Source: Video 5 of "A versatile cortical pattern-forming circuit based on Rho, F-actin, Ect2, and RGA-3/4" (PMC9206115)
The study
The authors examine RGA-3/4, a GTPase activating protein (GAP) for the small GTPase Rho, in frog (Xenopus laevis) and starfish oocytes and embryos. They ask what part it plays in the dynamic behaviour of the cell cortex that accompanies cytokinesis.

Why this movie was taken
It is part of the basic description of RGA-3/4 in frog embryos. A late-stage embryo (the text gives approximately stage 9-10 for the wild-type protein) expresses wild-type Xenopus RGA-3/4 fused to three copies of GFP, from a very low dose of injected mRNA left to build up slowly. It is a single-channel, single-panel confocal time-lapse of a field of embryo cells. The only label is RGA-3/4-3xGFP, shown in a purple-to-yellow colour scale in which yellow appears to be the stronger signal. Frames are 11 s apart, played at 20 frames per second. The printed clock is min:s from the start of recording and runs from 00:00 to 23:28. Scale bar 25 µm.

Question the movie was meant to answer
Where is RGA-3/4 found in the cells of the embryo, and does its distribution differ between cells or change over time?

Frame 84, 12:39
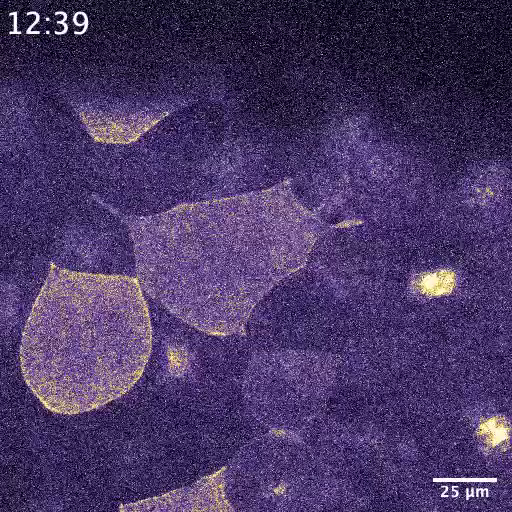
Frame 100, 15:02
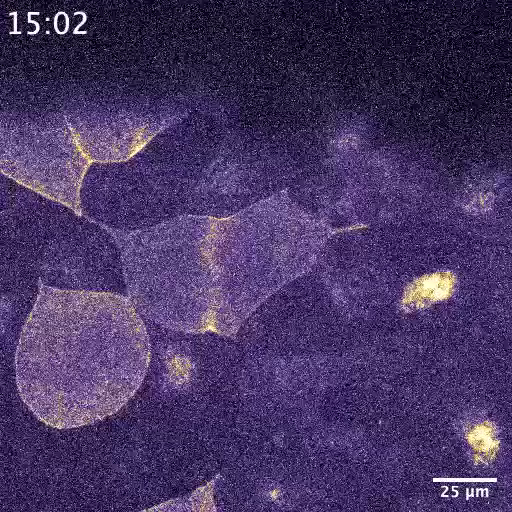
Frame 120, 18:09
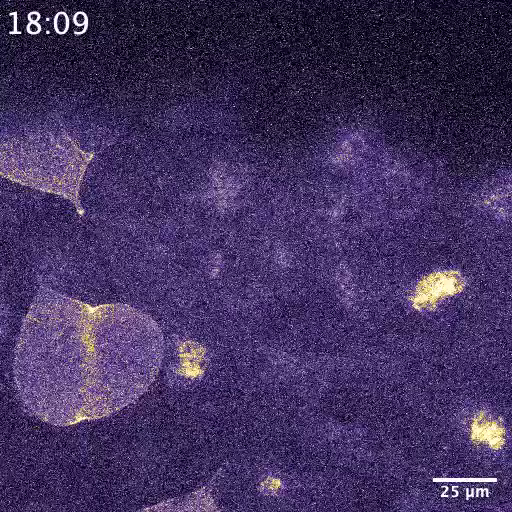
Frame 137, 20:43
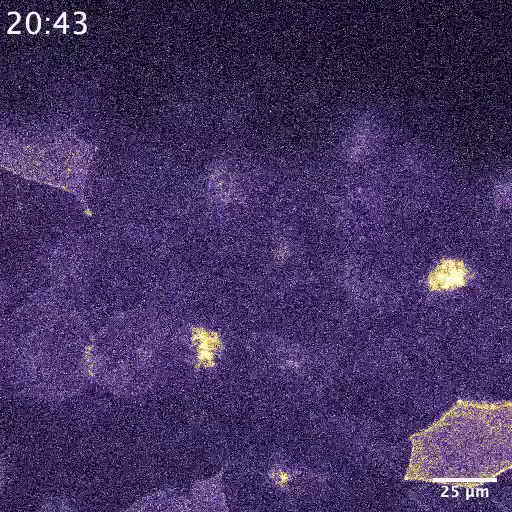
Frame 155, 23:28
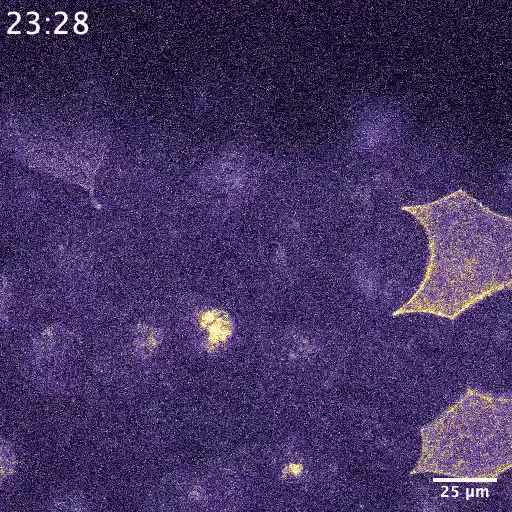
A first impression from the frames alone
Daughters appear to end with much less RGA-3/4 than the mother held. Seen: cytoplasm and cortex fall almost to interphase level during ingression, the furrow band also fades, and only small faint patches appear in daughters, while neighbouring interphase nuclei stay bright. Established: some mitotic Rho regulators, such as human Ect2, are degraded after mitosis. Inference: destruction at mitotic exit, resetting Rho inhibition. Nuclei outside the focal plane remain a real alternative.

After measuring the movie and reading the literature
Rho brake leaves daughter cells' cytoplasm after division
As five frog embryo cells in this film pinched in two, the glow of a protein that switches off Rho drained from the cytoplasm over minutes and reappeared strongly in only two of six daughter nuclei that could be followed, but one optical slice cannot show whether the rest was destroyed or was stored in nuclei outside the slice.

What cannot be decided comes first. Whether daughters hold less RGA-3/4 in total needs whole-cell z-stacks and a block of protein destruction; neither exists here. The one substitute, adding up the signal in the slice, fails its control: at nuclear envelope breakdown, when stored protein should only be released, the sum appears to rise five- to sixfold. A sixfold apparent loss at division is therefore not evidence of destruction.

What is seen is solid. RGA-3/4, an inhibitor of Rho, is nuclear in interphase and cortical in mitosis (paper text). In 5 of 5 dividing cells measured, the cytoplasmic signal falls. In the central cell it goes from about 30 units above interphase neighbours to zero, 10% gone at frame 95 and 90% by frames 115-120, three to four minutes. The third cell loses 66-75% later and the lower cell 61% earlier. While the central cell empties, neighbours barely change. In Video 6 (one cell) RGA-3/4 excess falls 58% while F-actin stays sharp. In Video 7, GAP-dead protein in one early embryo cell falls only about 30% before the film ends.

The nuclear record is mixed. Two of six daughter nuclei become bright: one lower daughter (92-141 units) and the third right daughter (42 to 108, then 92 at the end). Four stay at about 20-53. Against the entry ratio, daughter nuclei hold about 43% of expectation in the third cell, flat over the last frames, and about 9% in the central cell. These numbers count against simple re-import unless those nuclei lie outside the slice, which is assumed. Cell sums also fall 15-25% before division, so some slow loss or bleaching is possible.

I favour re-import with nuclei out of plane (about 55%), with destruction as a substantial contributor at about 30%. The first reader's mechanism is untested. The dimming is already visible, without comment, in the source's Fig. 3A, and Fig. S1D marks reforming starfish nuclei. Precedents are human Ect2 destruction after mitosis and turnover of human ARHGAP11A over hours. What is new is the timing in five cells and the two-of-six nuclear count, a modest addition.

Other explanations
1. Destruction at mitotic exit as a substantial contributor, alone or after import (about 30%; untested). For: 4 of 6 daughter nuclei dim; central nuclear sum about 9% of the crude expectation; the human homologue ARHGAP11A is short-lived (PMC11467045). Against: that half-life is only bounded at under 4 h, whereas loss here takes 3-4 min in the central cell; 2 of 6 nuclei refill; no total-amount measurement.
2. Daughters moving out of the plane as the main cause of cytoplasmic loss (about 10%). For: single plane, cells move and round up. Against: daughters' outlines stay visible while fading, and Video 6 F-actin stays sharp (1 cell).
3. Bleaching, gain or display artefact (about 3%). Against: neighbours in the same field barely change while the central cell empties. For: cell sums fall 15-25% before division, which bleaching or slow loss could explain, so a minor share is possible.
4. Change in GFP brightness (about 2%): no evidence either way.

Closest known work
Nearest: PMC9206115, the source (opened). Same nucleus-cortex-furrow-nucleus cycle, with the dimming visible in Fig. 3A. Left as new: only timing and size of the cytoplasmic loss in 5 cells, and the 2-of-6 nuclear count.
PMC3158779 (opened): human Ect2, a nuclear Rho activator, is destroyed by APC/C-Cdh1 after mitosis and must be nuclear for it; same idea, different protein, shown biochemically.
PMC11467045 (opened): human ARHGAP11A has half-life below 4 h, GID4-dependent; APC/C speculated for the rest; not tied to mitotic exit.
PMC3875446 (opened): ARHGAP11A rises from G1 to S/G2/M in mRNA and protein; no destruction shown.
PMC10659369 (opened): Drosophila RhoGAP15B and Ect2 leave nucleus for cortex; opposite step, another GAP.
PMC7758050 (opened): predicted APC/C substrates; no text match for ARHGAP or ECT2.
Zanin et al. 2013 (MP-GAP): cited by the source, not opened.

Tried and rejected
Bleaching or field-wide focus drift as the main cause: rejected by neighbours, though a 15-25% fall before division is unexplained. In-plane mass balance as proof of destruction: rejected, false 5-6-fold gain on mitotic entry. Suspected contamination of the third right daughter's nucleus by its bright neighbour: retested with the neighbour excluded; the rise holds (42 to 108), but it dips to 92 at the end. My earlier statement that the third cell's nuclear signal was still rising at the end was wrong: its sum is flat over frames 150-155. Blurred nuclei of the earliest divisions near the embryo edge stay at 25-55 units to the end; not used, and they also do not show refilling. A local-contrast test for first nuclear appearance was uninformative in the central cell, already positive before division. One script crashed and was rerun.

